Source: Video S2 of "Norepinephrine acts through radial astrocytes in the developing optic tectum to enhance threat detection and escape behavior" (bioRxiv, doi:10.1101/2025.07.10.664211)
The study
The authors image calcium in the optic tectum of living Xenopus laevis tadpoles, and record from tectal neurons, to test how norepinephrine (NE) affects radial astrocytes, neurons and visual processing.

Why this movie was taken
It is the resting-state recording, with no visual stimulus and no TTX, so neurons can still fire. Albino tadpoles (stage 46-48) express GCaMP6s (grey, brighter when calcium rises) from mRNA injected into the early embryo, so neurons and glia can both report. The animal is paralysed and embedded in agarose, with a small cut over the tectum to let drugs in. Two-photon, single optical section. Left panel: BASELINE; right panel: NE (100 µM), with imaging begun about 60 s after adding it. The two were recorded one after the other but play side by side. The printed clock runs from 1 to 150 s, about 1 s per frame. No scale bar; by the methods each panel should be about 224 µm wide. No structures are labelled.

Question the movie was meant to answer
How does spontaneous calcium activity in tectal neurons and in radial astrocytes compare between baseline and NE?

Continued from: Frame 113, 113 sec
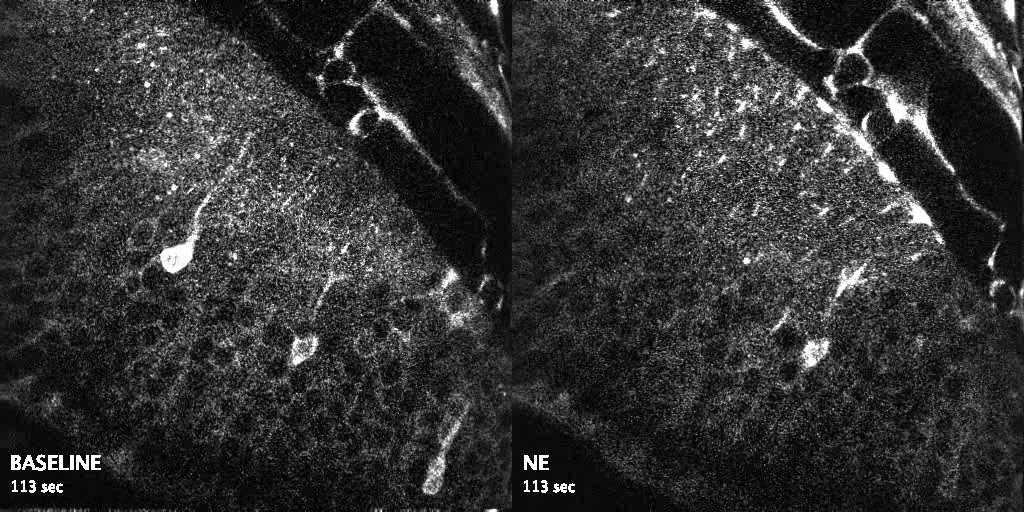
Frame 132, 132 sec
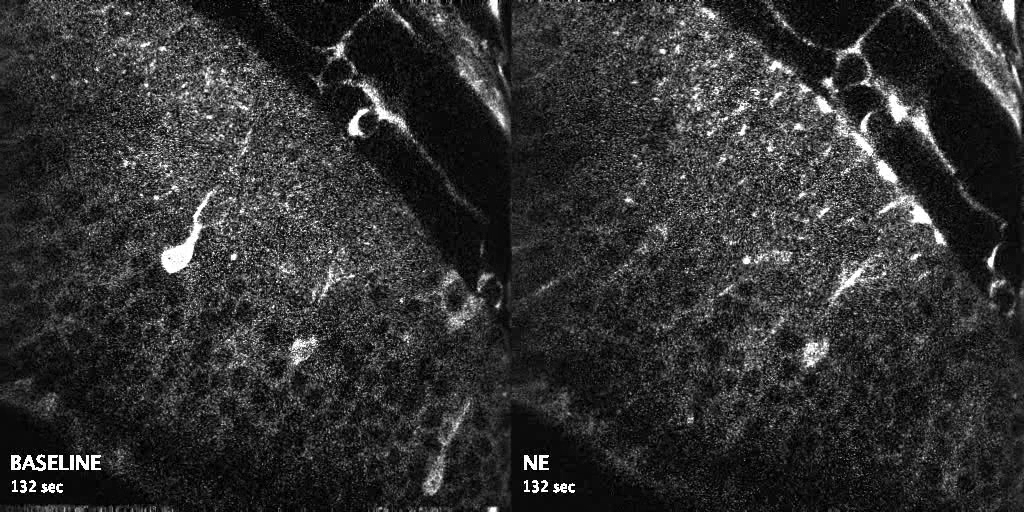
Under NE, the superficial branches and pial edge stay active, with only a slight, brief return of deeper segments at 116-118 s. Within that lasting signal, single structures pulse. The border cell I called gone lights up again at 116-120 s, as a clear ring at 124-128 s, and weakly at 131-132 s. Before the 124 s episode, the process on its ventricular side brightens at 122-123 s, so calcium rose in the process first. The oblong patch in the neuropil also pulses again, at 117-118 s. These look like separate neuronal transients. From 122 to about 127 s, a streak deep in the cell layer lines up with one beside the bright neuron, so a radial cell may be active there, though its ends are not visible. The bright neuron remains active.

At baseline, the active neuron's forked dendrite stays bright from 116 to 126 s, before dendrite and soma dim together by 129 s, consistent with renewed drive ending. Two small cells flanking the round neuron light up together at 119-121 s, just as a ring-shaped neuron farther along the layer does and nearby neuropil flares, then fade by 123-124 s; shared input is the simplest explanation. One part of the neuropil flares at 129 s, then fades, so activity remains local and brief.

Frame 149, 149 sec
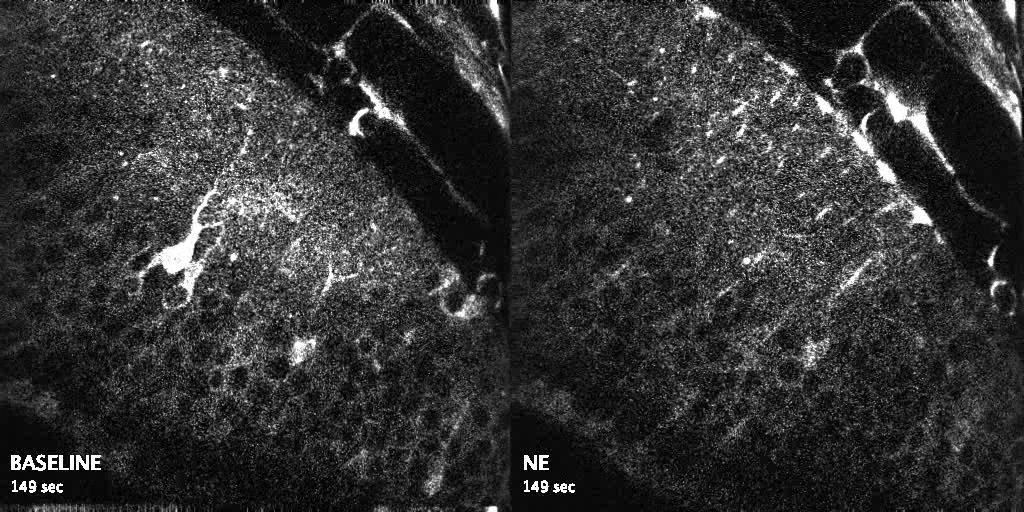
Under NE, calcium rises in a radial structure deep in the tectum while the superficial signal persists. From 134-135 s a process runs from a small soma-like swelling near the ventricle toward the neuropil, strongest around 137 s. At 141-143 s it lines up with a streak higher in the cell layer, along the same line that was active at 122-127 s, then fades by 147-149 s. This is the best radial astrocyte candidate so far, although it still cannot be followed to the pia. The border cell is a clear ring again at 134-135 s and is gone by 141 s, its third episode since 116 s, which is more like a repeatedly active neuron. The oblong patch in the neuropil pulses at 135 and 140-142 s. Radially aligned superficial segments thin slightly after 143 s, while the pial edge stays bright. The bright neuron dims.

At baseline, a strong local event closes the recording. Neuropil beside the round neuron brightens from 146 s, one cell touching it by 147-148 s and another by 149 s, each with a process. One of them also fired at 119-121 s. Neuropil leading somata fits shared input, though mutual excitation is possible. The slender cell near the ventricle fades. Baseline activity thus remains local and neuronal, whereas NE's is distributed and probably largely glial.

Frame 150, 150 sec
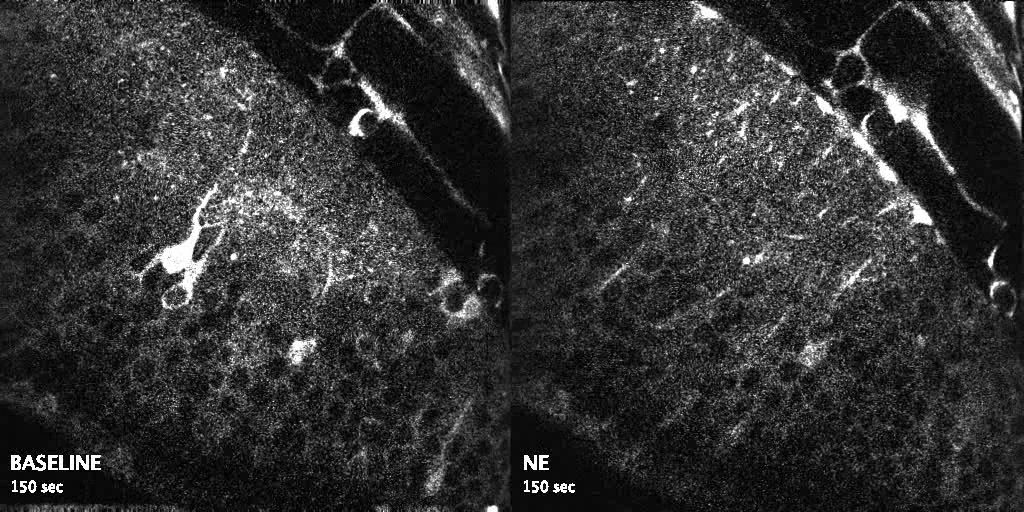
At baseline, the neuron touching the round cell is still gaining calcium: its soma is now a sharper, brighter ring, continuous with a process toward the neuropil, as a spike burst filling the cytoplasm would look. The companion on the round cell's other side keeps a bright process but loses its faint ring outline, so the two may not stay locked together, though one second cannot settle it. The adjacent neuropil glow softens slightly, suggesting that the shared input, if that was the trigger, is already easing.

Under NE, little changes in this second. Superficial segments and the pial edge stay bright, and a short radial streak in the cell layer sharpens beneath the border cell, where a brightening process preceded that cell's ring at 124 s; no comparable new soma has appeared. The movie therefore ends with local neuronal episodes at baseline and, under NE, a distributed neuropil signal that rose in two broad waves and then persisted near the pia. Radial astrocyte branches remain the probable source, but no cell was traced from ventricle to pia.

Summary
Tectal neurons report synaptic input and spikes as calcium in soma and dendrites; radial astrocytes run from ventricle to pia and branch in the neuropil. At baseline, individual neurons took turns: a ring-shaped cell with its process was active at 24 s, its neighbour from about 30 s and again at 57 and 94 s, and cells around the round neuron at 119-121 and 146-150 s. Neuropil glow shifted locally, probably following input.

About a minute into NE, two neurons were bright. One faded to a faint ring by 24 s and to background by about 40 s; the other kept fluctuating. From 8-11 s, puncta and short segments brightened near the pia, then spread through the neuropil. This first rise lasted to about 40 s; a second built from 53 s, peaked at 60-62 s and had left the depths by 76 s. Afterwards the deep neuropil stayed sparse, while short, radially aligned segments and the pial edge stayed bright through 150 s. A radial structure deep in the cell layer appeared along one line at 122-127 and 134-145 s. Calcium release in radial astrocyte branches probably explains the lasting pattern.

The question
The movie answers partly. Baseline activity is mostly neuronal: somata and dendrites light up in separate, local episodes (24, 57, 94 and 149 s), and strong rises occupy about 5% of the cell layer on average. Under NE this falls to about 1%, although a few cells still fire, including one at the neuropil border and an oblong patch, probably a soma, within the neuropil. Meanwhile distributed neuropil and pial-edge signals rise and persist (24, 57, 94 and 149 s). This suggests that NE shifts activity from neurons toward radial astrocytes.

The neuronal contrast is visible; the glial assignment is inferred. It gains support from the study's TTX movie (Video S1): with spikes blocked, NE brightens the superficial tectum first, then radial streaks and the ventricular soma band, while TTX alone shows no comparable change. Here no cell was followed from ventricle to pia, and axons or dendrites could contribute. The meninges show slow focus drift in both panels, but the baseline pial edge does not brighten with it. Fixed recording order, one section and no vehicle control also limit the conclusion. Imaging began after NE was added, so the onset is missing.

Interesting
1. The two bright NE neurons match baseline cells by position. The round cell, bright throughout baseline, fades over about 40 s in NE, while the other stays active. NE may suppress neurons selectively. Moderate confidence, since focus could contribute. Test: volumetric imaging of identified neurons with a nuclear marker, vehicle and washout.

2. Under NE, the neuropil signal changes character. The two broad rises include deep puncta and, in the first, beaded lines parallel to the pia, perhaps partly axonal. From about 77 s the remaining segments lie mostly along the radial axis, more so than at baseline. Distal branches and endfeet may sustain calcium after a mixed early response. Low to moderate confidence, because drift could change which processes are in the plane. Test: astrocyte-restricted GCaMP with a structural marker, with and without α1 or IP3-receptor blockers.

3. Twice in baseline (119-121 and 146-150 s), cells touching the round neuron activate together as adjacent neuropil flares; one cell takes part both times, and the second time the neuropil leads. Shared input is likely, though cells may also excite one another, perhaps through gap junctions. Low to moderate confidence, from two events. Test: paired recordings with glutamate-receptor or gap-junction blockers.

